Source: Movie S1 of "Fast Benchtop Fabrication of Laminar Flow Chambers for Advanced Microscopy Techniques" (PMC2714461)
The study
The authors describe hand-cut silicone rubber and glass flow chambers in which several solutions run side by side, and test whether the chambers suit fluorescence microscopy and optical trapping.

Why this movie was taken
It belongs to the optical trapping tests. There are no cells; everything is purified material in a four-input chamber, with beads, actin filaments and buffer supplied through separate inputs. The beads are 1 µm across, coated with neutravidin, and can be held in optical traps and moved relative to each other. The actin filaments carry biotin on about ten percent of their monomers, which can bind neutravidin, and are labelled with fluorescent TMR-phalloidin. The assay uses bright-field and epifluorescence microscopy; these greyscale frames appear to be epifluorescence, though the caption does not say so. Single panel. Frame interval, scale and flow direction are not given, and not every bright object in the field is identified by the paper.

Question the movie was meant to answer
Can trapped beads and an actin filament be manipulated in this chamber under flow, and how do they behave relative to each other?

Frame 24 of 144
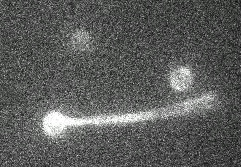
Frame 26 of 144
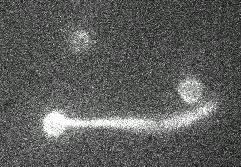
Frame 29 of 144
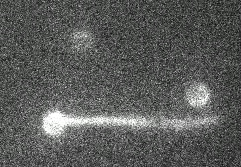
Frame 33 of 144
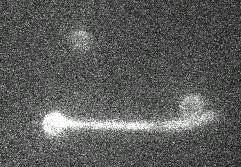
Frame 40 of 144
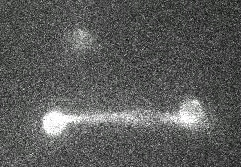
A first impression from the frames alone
An overhang of about one bead diameter disappears as the bead's near side brightens: possible zippering of the tail onto the bead. At frame 37 the filament still projects about a bead diameter past the second bead. At frame 40 the projection is gone, the bead's lower filament-facing side is brighter, and no clear overhang returns. Established knowledge: wrapping a 1 µm bead bends actin far more sharply than heat usually does, so several bonds would have to pay the bending cost. Inference: one side contact may spread into a wrapped stretch. A tail tipped out of focus, or a tail that broke off, would look similar. This would be a capture route by the filament's side, not its tip.

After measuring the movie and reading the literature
Filament's loose end disappears at the captured bead
In one recorded capture, a sticky bead touched an actin filament short of its free end, the loose end stopped sticking out over about five frames while the bead brightened by a similar amount, so the end probably stayed at the bead, but the movie cannot show whether it wrapped round it or only tipped out of focus.

The deciding tests for wrapping, a z-stack or a biotin-blocked bead, do not exist for this movie, and there is one capture event. What follows concerns that event only.

An actin filament tethered to one trapped bead streams in the flow while a second neutravidin bead is brought against its side. The first reader saw the stretch beyond the second bead vanish between frames 37 and 40 as the bead brightened, and proposed that the tail zips onto the bead.

The loss of the clear overhang is real. The tip sits near x=220 px until frame 38 with bead 2 at x=191, so about 1 µm lies past the bead centre. It fades over frames 39-43, and 0 of 102 later frames regain the lowest earlier value, although all 102 keep a small excess. The bead did not move to the tip: separation stays at 137 px.

The tail probably did not break off. The tail sector loses 10 thousand grey units, the disc gains 14, and the box changes by 0.3±2.5; 24 window choices give -3.1 to +4.1. The tail measured alone carries 15 beyond the rim and 33 beyond the contact. But a quadrant of the bead with no filament brightens about 20%, close to the 23% of the downstream half. A general brightening could therefore mimic conservation, and I leave breakage at 8%. Span light also falls 12% from frame 42 without a proven cause.

Wrapping itself is untested. The rim brightens most upstream, where the filament crosses onto the disc, and frame 36 has that bright edge with the overhang still present. Haze above the bead rises relative to its core, and a faint lower-right glow grows later, also visible in Fig 5B; both suit a tail out of focus. Against that, the rings downstream of the bead darken while the disc gains. When bead 2 is later moved 11.7 px away, the filament tightens though little in-plane slack was visible: bead rotation, release, or hidden slack.

Bending energy of about 24-34 kT would be affordable (inference). I put a tail lying against the bead at 50% and a defocused tail at 35%.

The paper says only that bead and filament 'become tightly linked' near the free end and shows before and after. Multiple bonds and bending at a side-attached bead are already described for microtubule dumbbells. This is a caution about dumbbell geometry, not new biology.

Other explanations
1. Tail tethered at its base but tipped in z or swinging close to the bead, so defocused (about 35%). For: residual excess in 102 of 102 later frames, late lower-right glow also faintly seen in Fig 5B, higher haze-to-core ratio. Against: flow had held the tail downstream and in focus for 38 frames; light in the downstream rings from 14 to 34 px falls by 8.3 while the disc gains 5.8, whereas simple spreading should fill the rings. Wide-field light is largely kept on defocus, so the budget cannot exclude it.
2. Breakage (about 8%). Predicts a loss of 15 (at the rim) to 33 (at the contact); measured +0.3±2.5, or -4.9±3.4 in a wider fixed window. Not fully excluded, because an unrelated brightening of the bead could hide a loss. Span light also falls 159 to 139.5 from frame 42; it lies upstream of the tail and is unexplained, perhaps blur (width 4.4 to 5.8 px).
3. Bead re-bonded at the tip (about 5%). Against: bead position constant to about 1 px across the event.
4. Splice, duplicate frames, saturation (about 2%). No duplicates, under 1% saturated pixels.
Not exclusive: overlap of filament and bead in projection contributes to the bright edge, as frame 36 shows, but does not remove the overhang.

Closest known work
Nearest: PMC6053307 (passages opened). Same: neutravidin 1 µm beads in two traps on a biotinylated filament; it notes that multiple bonds may form, loading is off the centreline, and the filament bends near the bead attachment under extension. Differs: microtubules and flagella, no free tail taken up. Left as new: only one filmed instance of an actin tail leaving view at capture.
PMC5461480 (passages opened): actin suspended on poly-lysine beads; no tail behaviour in those passages.
PMC7583892 (passages opened): actin end-attached to a trapped bead by gelsolin; no wrapping in those passages.
PMC7109186 (passages opened): microfluidics for actin, review; no bead wrapping in those passages.
PMC9581844 (abstract only): theory of an elastic rod on a capstan.
Classical laser-trap papers on dumbbell compliance are a lead from memory, not found in these searches.

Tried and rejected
Free disk fits of bead 2 were unstable after contact; replaced by template matching on the upper half. Global intensity totals were dominated by haze and drift; replaced by local-background budgets with the lone tail as positive control and 24 window and background variants. A wrapped length from centreline contour was abandoned: the quartic trace misses motion blur and out-of-plane slack. Light conservation as proof of wrapping was rejected, because a filament-free quadrant brightens nearly as much in proportion. Late budgets were not used: by frames 121-144 the box falls 18%, the left disc 14%, while the third bead rises 20%, so bleaching and focus are both changing.

